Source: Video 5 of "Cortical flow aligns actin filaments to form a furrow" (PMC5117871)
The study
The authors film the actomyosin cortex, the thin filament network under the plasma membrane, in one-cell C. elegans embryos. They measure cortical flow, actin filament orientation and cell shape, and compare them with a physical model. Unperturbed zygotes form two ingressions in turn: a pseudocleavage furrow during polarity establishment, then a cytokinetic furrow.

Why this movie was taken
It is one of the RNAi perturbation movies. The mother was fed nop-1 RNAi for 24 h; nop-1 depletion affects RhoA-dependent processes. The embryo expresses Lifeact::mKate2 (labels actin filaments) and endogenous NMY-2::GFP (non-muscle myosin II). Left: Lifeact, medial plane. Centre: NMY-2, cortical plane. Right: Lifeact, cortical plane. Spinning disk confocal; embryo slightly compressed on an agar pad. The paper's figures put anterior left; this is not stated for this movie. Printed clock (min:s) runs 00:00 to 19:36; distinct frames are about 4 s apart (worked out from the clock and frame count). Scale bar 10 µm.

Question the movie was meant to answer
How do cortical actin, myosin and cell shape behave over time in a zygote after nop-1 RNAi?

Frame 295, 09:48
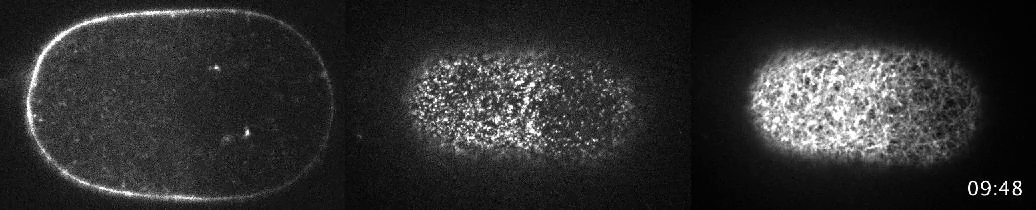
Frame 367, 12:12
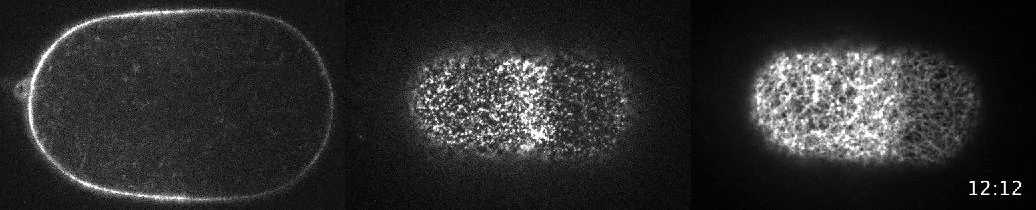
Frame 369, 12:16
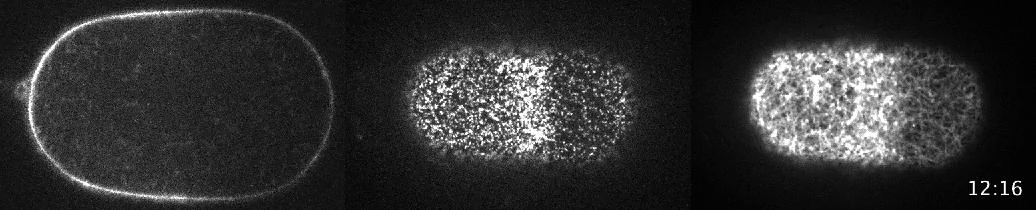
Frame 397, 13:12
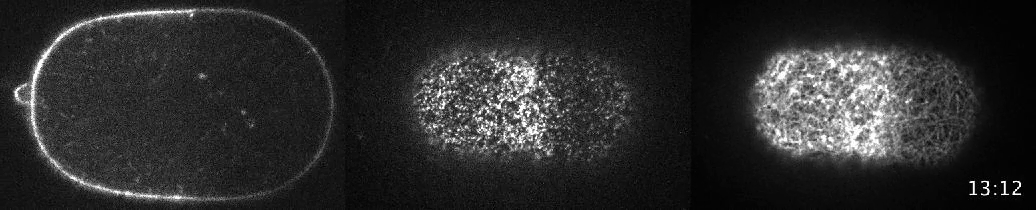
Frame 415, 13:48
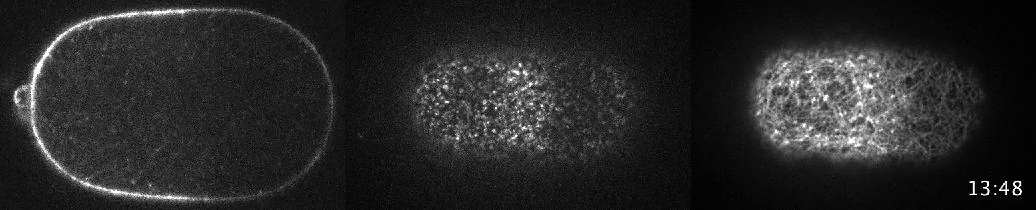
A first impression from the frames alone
Bright transient actin bodies appear in the cytoplasm around pronuclear meeting and centring. Seen: bright, sometimes elongated Lifeact spots flank the clearing from about 09:16, number several by 10:38, shift with it, fade by 12:12 and return near 12:52-13:12. A single similar spot is present mid-cell at 05:36. The notes suggest centrosomes, but there are more than two spots and their positions vary. Inference: they could be actin comets or actin coats on endosomes or other vesicles collected by microtubule asters, or nucleation on centrosome-associated material. It is unknown whether they depend on nop-1 depletion.

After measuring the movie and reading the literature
Actin comets gather around pronuclei, as already known
Bright, short-lived clumps of actin flare beside the dark, presumably pronuclear, zone of this worm embryo and of one other treated embryo, with dimmer ones in the one untreated embryo, and they most likely are the "actin comets" described in 2007.

As the cytoplasmic clearing that marks the pronuclei moves to the centre of this zygote, bright clumps of Lifeact signal flare beside it. The reader's observation holds. The first lights up at frame 279 and its opposite at 285, about 11 um apart. They reach 7-10 times local background, stretch, split, bend into crescents, dim and re-condense over tens of seconds. After a pause at frames 361-373 a second burst follows from 375 to about 399. Up to three are seen at once, and others occur elsewhere, so they are not simply two centrosomes.

Two tests sharpen this. Detections brighter than five times local background number 54 in the window 7 to 2 min before furrowing and 1 in the rest of the earlier movie. They lie a median 8.4 um from the darkest cytoplasm, where random positions give 17.2. At a three-fold threshold the contrast is weak (110 inside, 75 outside), so the claim covers only the brightest bodies. The dark region is a proxy, and repeated frames are not independent.

The ani-1 embryo shows the same, more strongly (67 detections; 5.0 against 13.9 um). The unperturbed embryo has dimmer curved bodies by eye, but none above five-fold and no measured clustering; the mlc-4 embryo shows none either apart from faint spots. Bright clustering is thus 2 of 4 embryos, both RNAi. nop-1 loss is not required, but an effect of RNAi on brightness is not excluded with one control.

The source paper does not discuss the bodies in the passages searched; its figures for this condition contain no measure of them.

They have a close precedent. Velarde et al. 2007 described curvy actin comets that peak just before prometaphase, gather around pronuclei between meeting and prometaphase, sometimes associate with centrosomes, and depend for their maximum number on Arp2/3, CDC-42 and profilin but not NMY-2. Phalloidin stains them in wild type. Speeds here (0.118 +/- 0.084 um/s) are about half the published 0.22 +/- 0.10, though overlapping; compact shape and recurrence in place also count against a simple match.

I put identity with those comets at about 78%. No second actin, centrosome or membrane marker exists here, so mechanism and cargo are untested. What is left as possibly new is a small point: a few bodies seem to open into a crescent or faint ring and re-condense, which one focal plane cannot separate from comets turning or crossing the plane.

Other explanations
1) Actin coats on larger vesicles or endosomes collected by asters (may overlap with comets): crescents and one ring-like patch fit, compact slow bodies fit; no membrane marker. Velarde et al. judged comets different from early endosomes by trajectory and speed. About 14% as a separate structure.
2) Actin nucleated on the two centrosomes: the flanking pair at frames 285-303 fits, but up to three bodies occur at once, they split, disappear for 10-20 s, and others arise at (302,81) and at 05:36. About 4%; no centrosome marker.
3) Lifeact aggregates: inert aggregates would not flare, split and re-condense in tens of seconds. About 4%; the straight rod in Video 7 may be a different thing.
4) Focal-plane crossing: certainly contributes to appearance and disappearance; cannot by itself explain splitting and shape change. Not separable in one plane.
5) Effect of nop-1 depletion: not required for the bright form, since the ani-1 embryo has it. That RNAi or strain state raises brightness or clustering over the unperturbed embryo is not excluded: the single control is dimmer, with a higher cytoplasmic background and unknown display scaling.

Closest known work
PMC2323969 (opened), Velarde et al. 2007: actin comets in one-cell embryos (GFP::MOE), often curvy or curly; number peaks just before prometaphase; from pronuclear meeting to prometaphase they coalesce around pronuclei and sometimes associate with centrosomes; 0.22 +/- 0.10 um/s; phalloidin-positive in wild type; maximum number reduced by arx-1, cdc-42 and pfn-1 RNAi, not by nmy-2 RNAi. Same: stage, place, shape, transience. Differs: Lifeact probe, nop-1 and ani-1 backgrounds, one medial plane, more compact and slower bodies, repeated flares and a crescent/ring-like form. Left as new: only the last, seen in a few bodies. PMC7279410 (opened by keyword): review; no passage on these bodies returned. PMC5552355 (abstract only): dynein organelle transport, no actin bodies in the abstract. PMC6545563 (abstract only): centrosomal actin in mitotic cells, another system.

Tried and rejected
First spot count was dominated by cortical signal and replaced by a deep count more than 40 px from the outline. At >3x local background the main movie has many early detections, so the burst claim was narrowed to >5x. The earlier wording that bodies 'rise in three embryos' was withdrawn: measured clustering of bright bodies holds in 2 of 4. Integrated intensity fluctuated with neighbours and focus and could not show dispersal. Linking missed frame 291 and merged neighbours. Speeds in the other movies at 4-s steps: Video 1 0.123 (n=9), Video 6 0.102 (n=101), Video 7 0.099 um/s (n=8), all below the published mean; nearest-neighbour linking caps fast movers and real spot jitter adds to slow ones.

